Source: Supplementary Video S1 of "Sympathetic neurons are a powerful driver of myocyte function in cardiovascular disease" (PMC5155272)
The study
The authors grow sympathetic stellate neurons from four-week-old rats on top of ventricular myocytes from neonatal (P3) rats, using normotensive Wistar Kyoto (WKY) and pro-hypertensive SHR animals in matched and crossed combinations. They stimulate the neurons with nicotine and measure cAMP in the myocytes with a FRET sensor, to ask what each cell type contributes to the disease phenotype.

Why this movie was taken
It shows the basic culture, here WKY neurons on WKY myocytes (WKYnWKYm), on day five after plating. No drug is mentioned for this recording. It is a single grey-scale transmitted-light view, described as phase contrast, with a 20x lens and no fluorescent marker. The neuron named in the legend lies left of the centre; its cell body measures 40 µm. The other cells are not individually labelled. The image is stated to be 1 mm wide. The video is described as real time; the frame interval is not given and no clock is printed.

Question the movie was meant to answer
What do the cells of this co-culture do in real time, and do different parts of the field behave alike or differently?

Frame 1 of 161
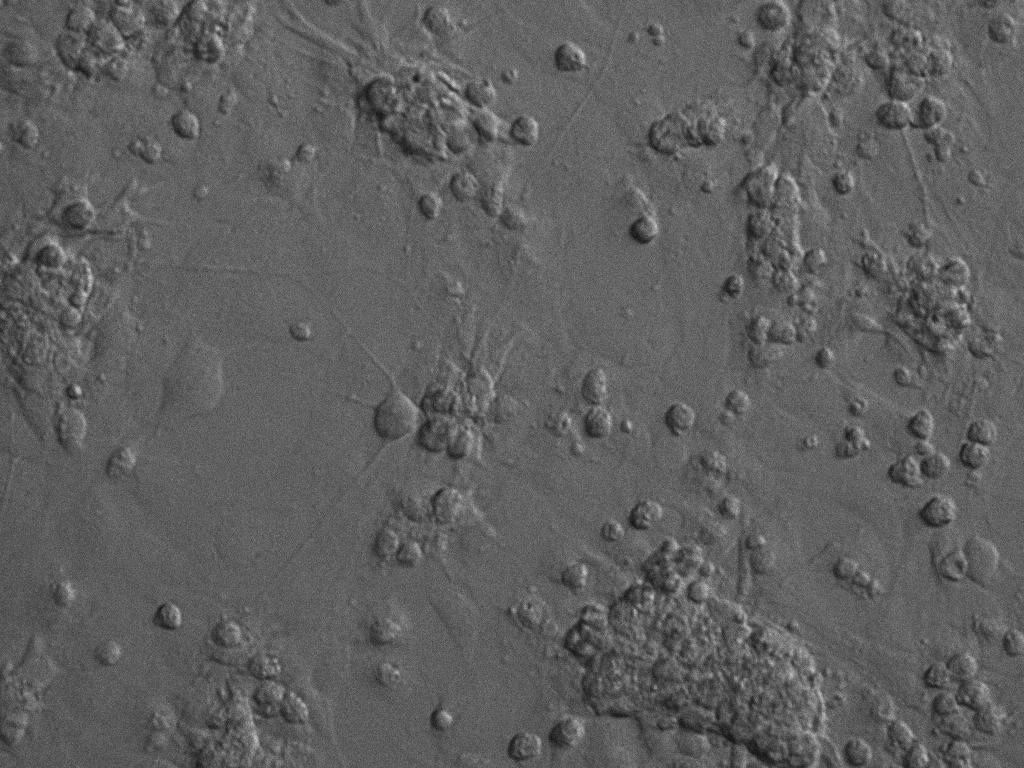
This is a rebuilt piece of the heart's sympathetic supply: stellate ganglion neurons growing on neonatal ventricular myocytes. In the body, a firing stellate neuron releases noradrenaline from varicosities along its axon. Myocyte β-adrenoceptors then raise cAMP, and PKA increases calcium entry and reuptake, so the muscle beats faster and harder. Neonatal ventricular myocytes in culture often beat without nerve input, and gap junctions can synchronise those in contact. The wider study drives the neurons with nicotine and reads myocyte cAMP; here, with no drug mentioned, the healthy-strain pairing should show baseline behaviour.

At day five, the named neuron has a smooth, rounded soma and sends fine processes away from it, one up and to the left, a fainter one toward a large pale, flat cell beside it, and one downward and away from the muscle, while its soma abuts a small cell cluster. Other cells have gathered into compact aggregates, some anchored by tapering extensions, probably myocytes with some non-muscle cells. Thin, spread cells and fine fibres cross the ground between them, so areas that look empty may hold a low-contrast contractile layer. The many isolated round cells are probably loosely attached or dying. One still frame cannot show beating, nor whether neurites make working contacts; shared or separate rhythms among these patches would reveal how they are coupled.

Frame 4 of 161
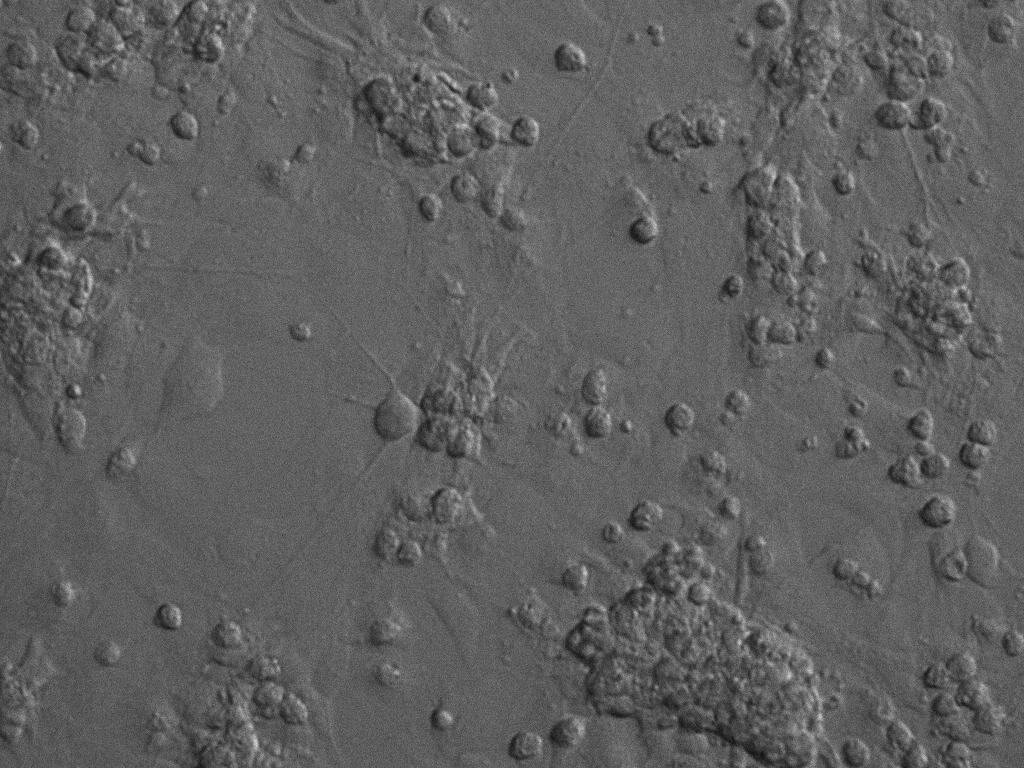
The culture is beating, and the first frames catch one contraction passing through the whole field. The upper-right aggregates are already short in frame 1. The upper aggregate peaks by frame 2, its attached cells pulled about 7 µm up and toward its fan of fibres. The cluster beside the named neuron shortens by about 3 µm at frames 2–3, as the left-margin cells shift by nearly 5 µm. The large lower aggregate squeezes at frame 3, its two sides drawing about 5 µm closer, and the patch at the lower left is last, still contracted now while the upper right has mostly relaxed.

This brief, reversible pull is what a myocyte twitch should look like: an action potential admits calcium, the sarcoplasmic reticulum releases more, and myosin shortens the cells until the calcium is cleared. The staggered timing suggests that excitation spreads from patch to patch, probably through gap junctions in the thin cell layer between them, though one beat cannot exclude a coincidence or a mechanical tug.

The neuron's soma is pulled just over 1 µm toward its cluster and starts back, as a passive passenger would be. Isolated round cells hardly move, so this is not stage movement.

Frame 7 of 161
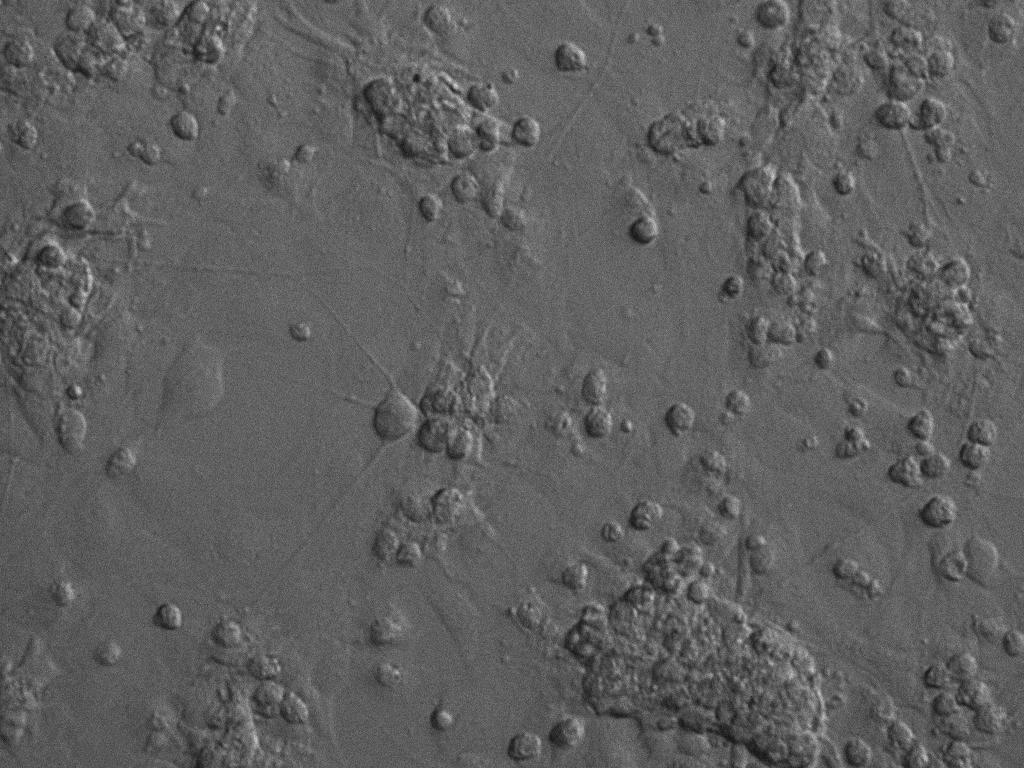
The culture is finishing its relaxation. The cluster pressed against the named neuron lengthens again: its lower cells slip about 1 µm down and slightly toward the neuron while the strands above them lift back. Because the previous frames showed these cells drawn the opposite way, this is the recovery half of the twitch, with calcium returned to the sarcoplasmic reticulum or pumped out and stretched attachments pulling the cells back.

The large lower aggregate recoils most in this interval, its right flank moving almost 3 µm outward, because it contracted late and was still short when the interval began. The lower-left patch is the last to let go, and by the current frame every patch is at rest. The order of relaxation therefore repeats the order of contraction, as expected if each patch runs through a similar twitch after its own delay.

The neuron's soma settles back by under 1 µm, away from the cluster that had tugged it, and its neurites keep their course. Nothing suggests that it triggered the movement. Isolated round cells nearby stay put.

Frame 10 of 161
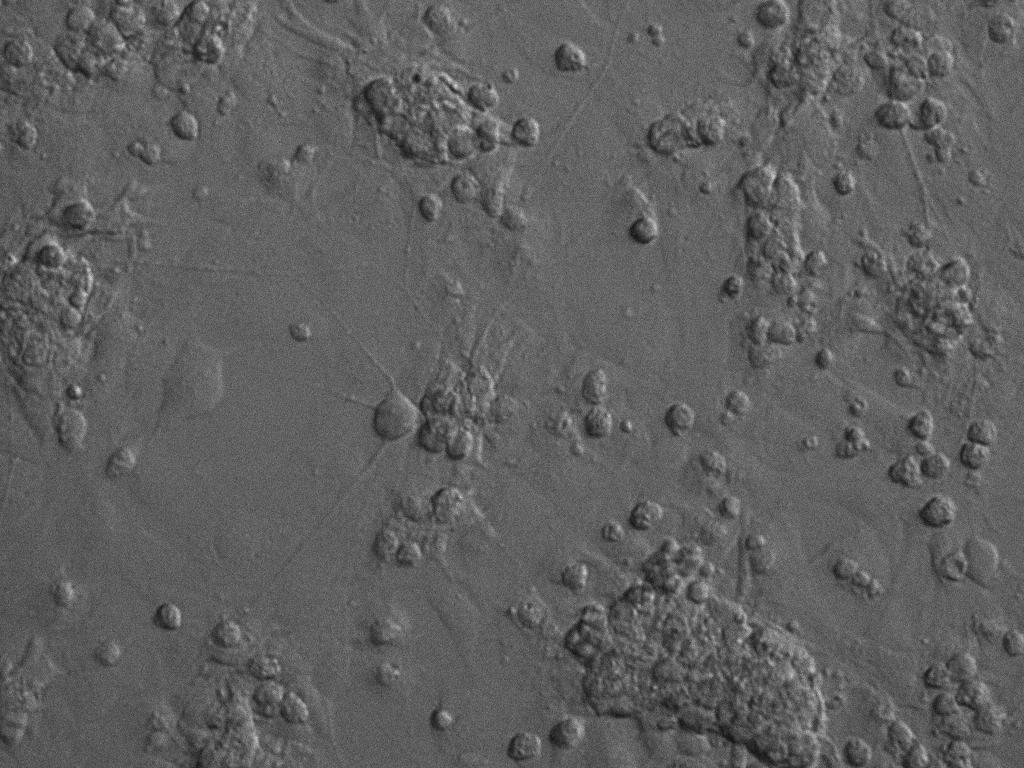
The culture is at rest between beats. From the previous frame to this one no patch moves measurably: the cluster beside the named neuron, the upper and large lower aggregates, the left-margin cells and the thin layer between them all hold the relaxed shape they reached after the first twitch. The cluster's earlier downward shift is therefore recovery, not a held contraction.

In this phase the myocytes keep cytosolic calcium low, so few cross-bridges pull and the tissue sits where its attachments balance. Cells able to pace themselves would meanwhile be drifting slowly back toward threshold, which transmitted light cannot show. The simultaneous quiet also says something about the field: no patch fires on its own in the gap, as independent pacemakers of different rates would sometimes do, although one gap is a short test.

The neuron's soma and neurites are equally still.

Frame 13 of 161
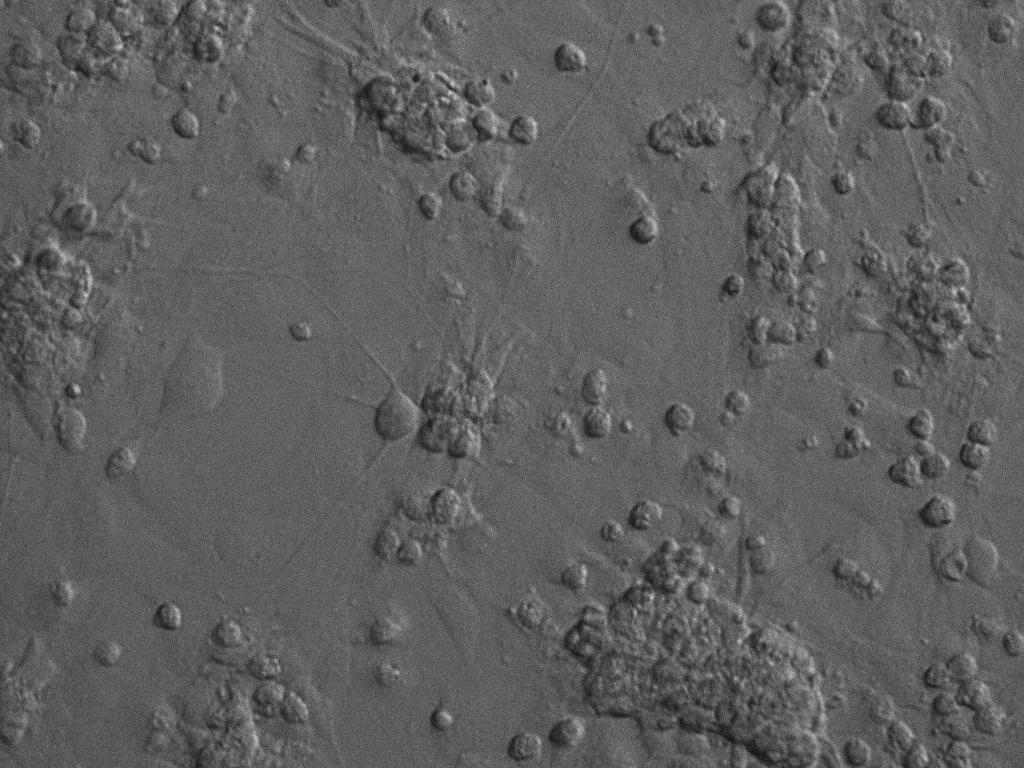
A second beat is now spreading through the field. The upper-right aggregates begin to shorten first, at frame 12, when the upper aggregate is only partly contracted and the cluster beside the neuron still rests. By the current frame the upper aggregate is at its peak, its attached cells pulled more than 6 µm upward and toward its fan of fibres. In the neuron's cluster, the lower cells move up and away from the soma and the strands above come down to meet them, shortening it by more than 2 µm. This reverses the earlier shift, as expected if that was relaxation.

The left-margin and upper-left cells are also contracting, but the large lower aggregate has barely begun and the lower-left patch is still at rest. Its stillness here is a matter of timing, since it squeezed late in the first beat too. The repeated order favours excitation travelling through a connected myocyte layer, probably by gap junctions, over independent beats that happen to coincide. A mechanical pull passed from patch to patch could contribute.

The neuron's soma is drawn about 1 µm toward its cluster, after the upper right has already contracted, so it does not look like the starting point of the beat. Loose round cells between the patches hardly move.

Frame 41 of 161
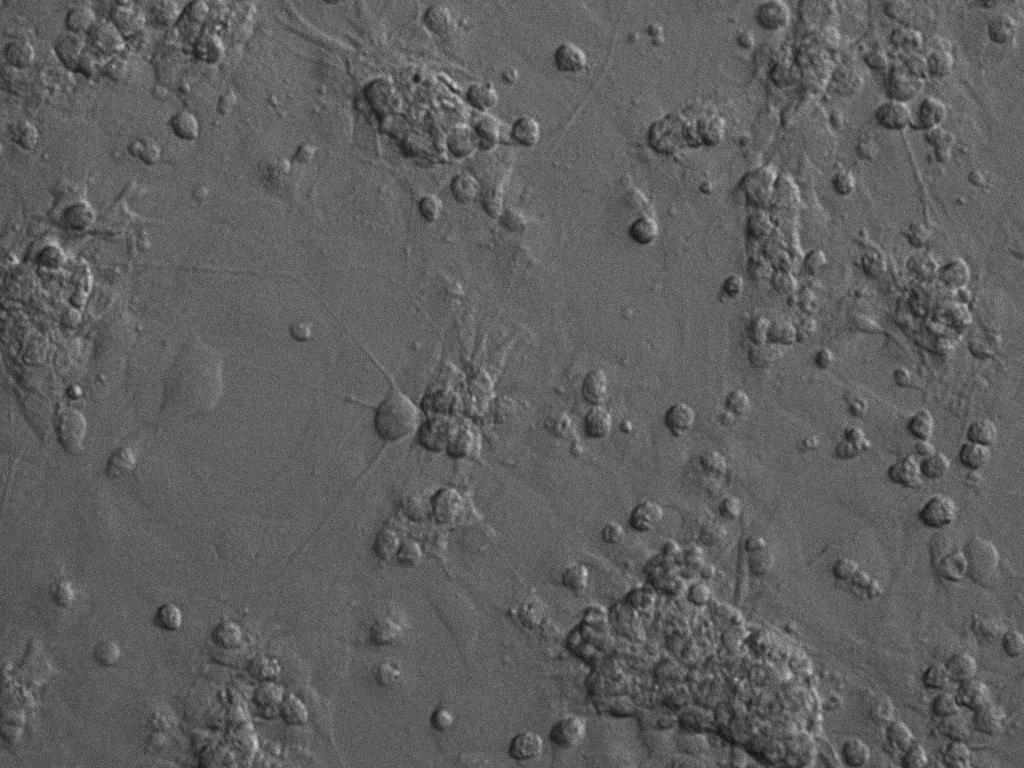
The culture is beating repeatedly as one unit. Counting the beat already under way at frame 13, three contractions fall in this interval, near frames 13, 24 and 39, and every patch takes part in each. A twitch takes about five frames from start to near-full recovery, then the tissue rests. The wave is not over in the current frame: the upper aggregate is almost relaxed and the neuron's cluster half relaxed, while the large lower aggregate and lower-left patch are still near peak contraction.

The third beat differs. It comes about 15 frames after the second, not 11, and it begins elsewhere. In the first two, the upper right led and the left-margin cells followed by about a frame. In this one the upper left moves first and the left margin and upper right follow almost together, a third of a frame later; the lower patches still come last. The usual pacemaker site probably failed or was blocked once, and a second site then escaped. In other neonatal ventricular cultures, longer gaps also tend to accompany larger shifts in where a beat starts (PMC9541716).

The neuron's soma is pulled about 1.5 µm toward its cluster in each beat and its upper neurite keeps its course. The soma moves after the leading patches, so local triggering is unlikely.

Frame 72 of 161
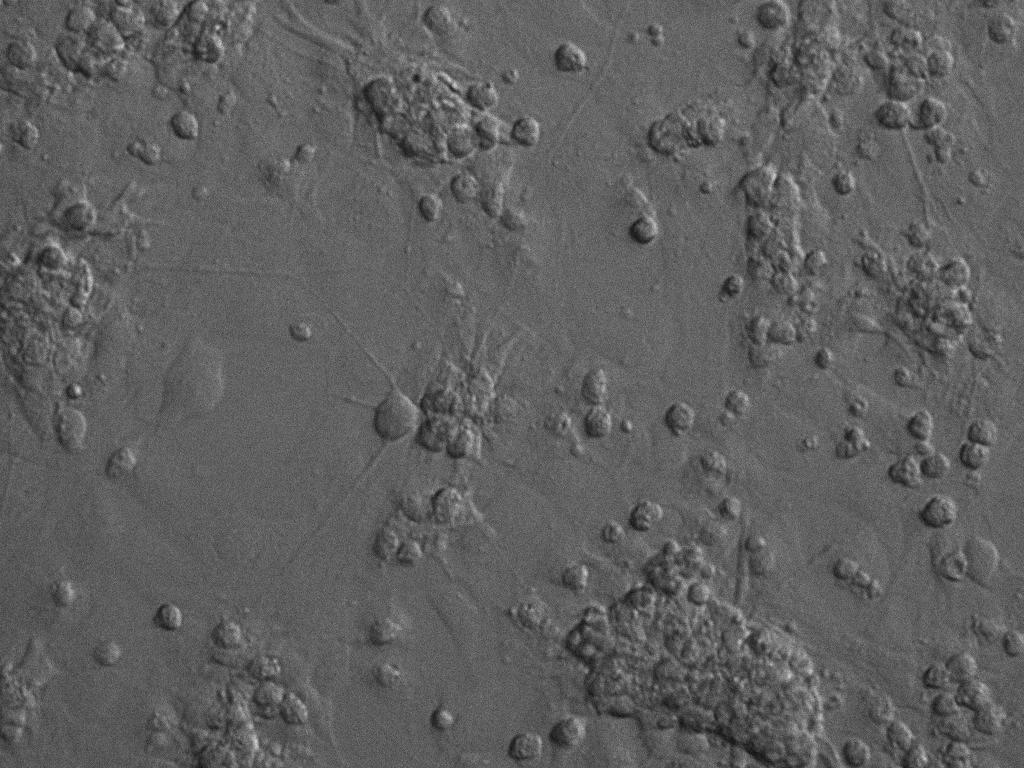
The usual activation order has returned and the tissue keeps its mechanical set-point. Three more beats pass, near frames 47, 59 and 70, each led by the upper right and reaching the upper aggregate, the neuron's cluster, the left margin and finally the lower patches. The first comes only about seven frames after the late beat that began at the upper left, so the two odd intervals add up to two normal cycles. That is what would happen if the usual pacemaker kept its own time while one of its beats was replaced by an escape beat, though a chance match is possible.

The current frame catches the end of a beat: the upper aggregate is nearly relaxed, while the large lower aggregate is still well contracted and the lower-left patch more so. Between beats every patch returns to the same shape, so calcium removal and elastic recoil still keep up, without contracture or detachment.

The neuron's soma again follows its cluster by about 1.5 µm and returns. Its upper neurite lines up with a fine fibre running to the left-margin aggregate. The two may be one process, giving the neuron a possible route to muscle well beyond its adjoining cluster, but no synapse or influence on beating is shown.

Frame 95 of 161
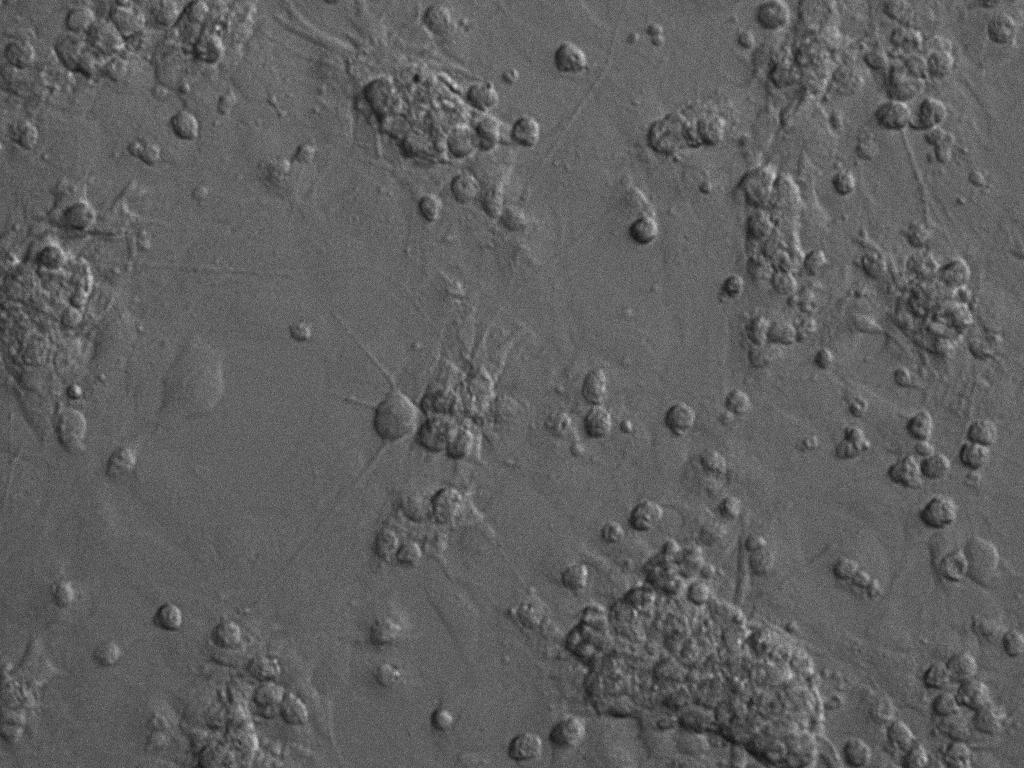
The rhythm is steady: two more beats, near frames 81 and 92, keep the usual spacing of about 11 frames and the usual order from upper right to lower left. The upper aggregate's attached cells swing by 6–7 µm and the left-margin cells by about 5 µm. The neuron's cluster shortens by about 3 µm, half a frame after the upper aggregate, so it does beat in a fixed relation to it. The large lower aggregate squeezes about a frame later again. These sizes match the earlier beats, so neither the force nor the load has visibly changed. With no drug mentioned, spontaneous myocyte activity is sufficient to explain this, although noradrenaline release from the neurons cannot be excluded.

The current frame lies in the tail of the second beat: the upper aggregate is almost at rest, while the large lower aggregate is still about half contracted and the lower-left patch more so. The cluster's slightly shifted cells are therefore a phase of the beat, not remodelling.

The neuron's soma moves with its cluster by about 1.5 µm and returns, and its neurites hold their course.

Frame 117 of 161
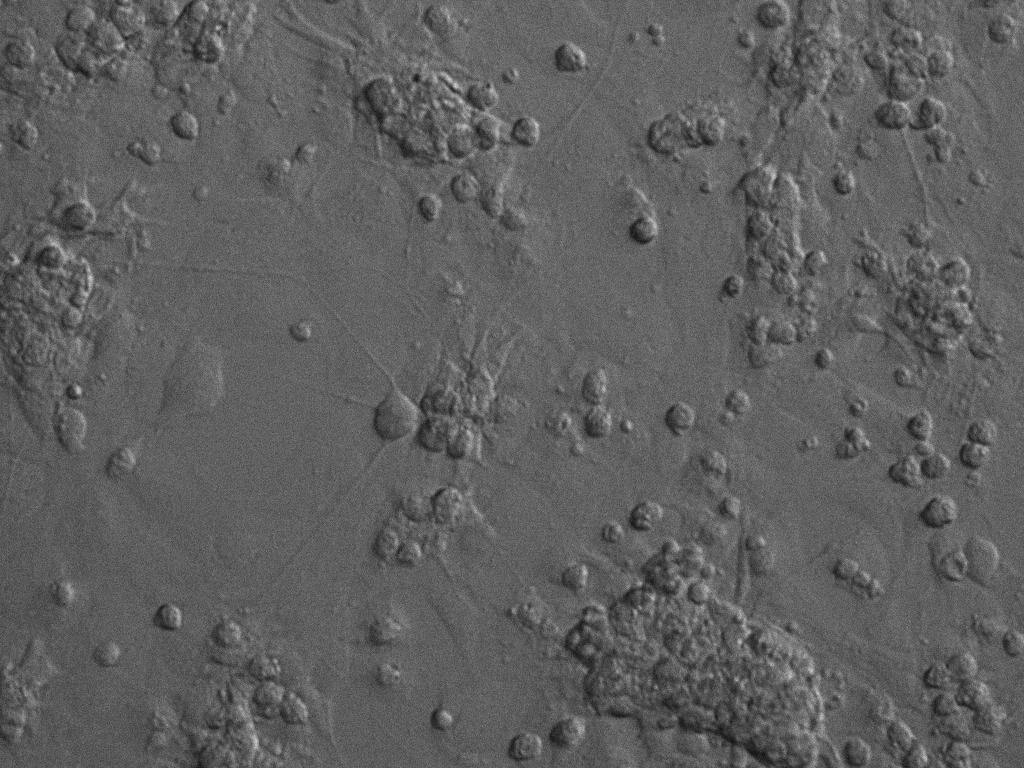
The myocytes hold a steady state: two more beats, near frames 104 and 115, spread in the usual order and at the usual spacing, and each patch moves as far as before. The upper aggregate is again followed by the neuron's cluster and then by the large lower aggregate, whose flanks draw about 5 µm together. That aggregate is therefore contractile or at least firmly tied to contracting cells, and simply late. In the current frame it is still releasing while the upper aggregate has almost finished. Full return between beats suggests that calcium removal and attachment keep up with repeated work.

The fixed delay from the upper right to the lower patches takes about a fifth of the beat cycle for under a millimetre. Dense neonatal rat myocyte layers elsewhere conduct at about 150 mm/s (PMC10920281), which would cross that distance in milliseconds. Conduction here is probably held up at sparse links between patches.

The neuron's upper neurite can be followed to a bend where it appears to join the fibre running to the left-margin aggregate, supporting the idea that they are one process. It could carry noradrenaline-releasing varicosities to distant muscle, but neither release sites nor control of the beat can be seen. The soma only follows its cluster.

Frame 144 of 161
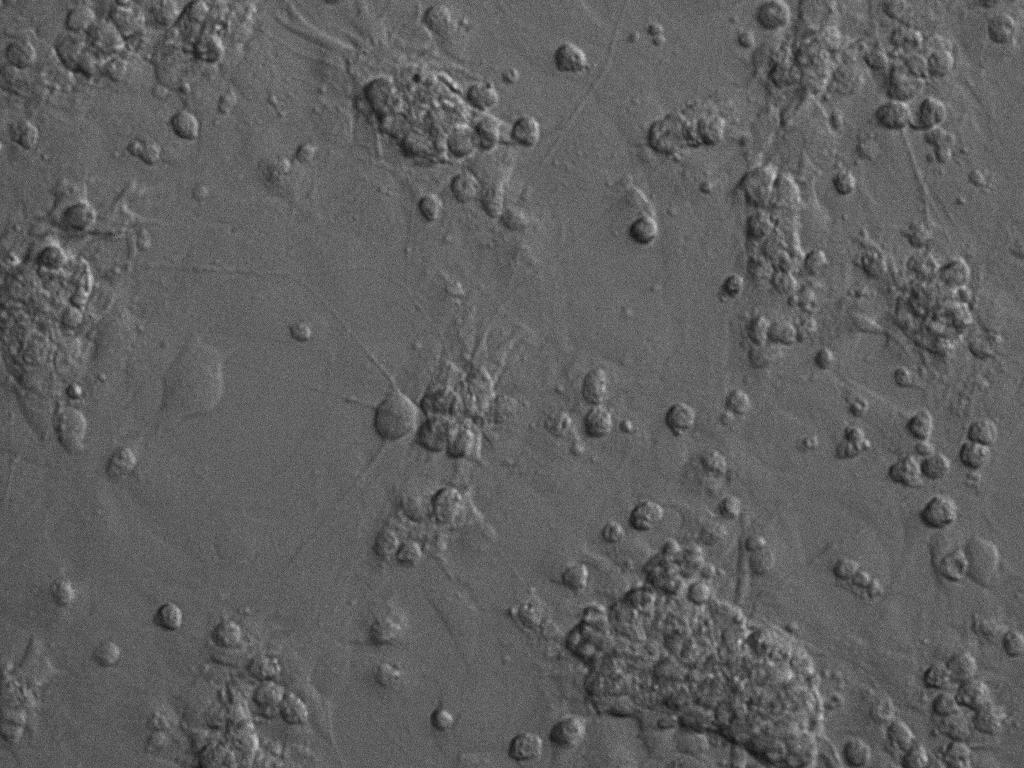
The culture slows a little but keeps its order and strength. The next two beats come near frames 129 and 142, after gaps of about 15 and 12–13 frames in place of the usual 11. Both start at the upper right, so unlike the earlier late beat this pause did not hand control to another site. The leading pacemaker itself probably reached threshold later, a beat-to-beat variation that such cultures show without nerves (PMC9541716), though a change in nerve drive would look the same.

Every patch takes part in both beats. In the latest, the upper aggregate swings by more than 6 µm at frames 141–142, and the neuron's cluster shortens by about 3 µm at frame 142. The left margin follows closely, then the large lower aggregate peaks at frame 143, its flanks about 5 µm closer. In the current frame the upper aggregate is nearly relaxed, the cluster partly so, and the lower patches still more than half contracted, so the cluster's movement stands out only because it runs later than the aggregate. Coupling between patches looks intact, and each regains its resting shape.

The neuron's soma is drawn just under 2 µm toward its cluster with each beat. Its neurites keep their course.

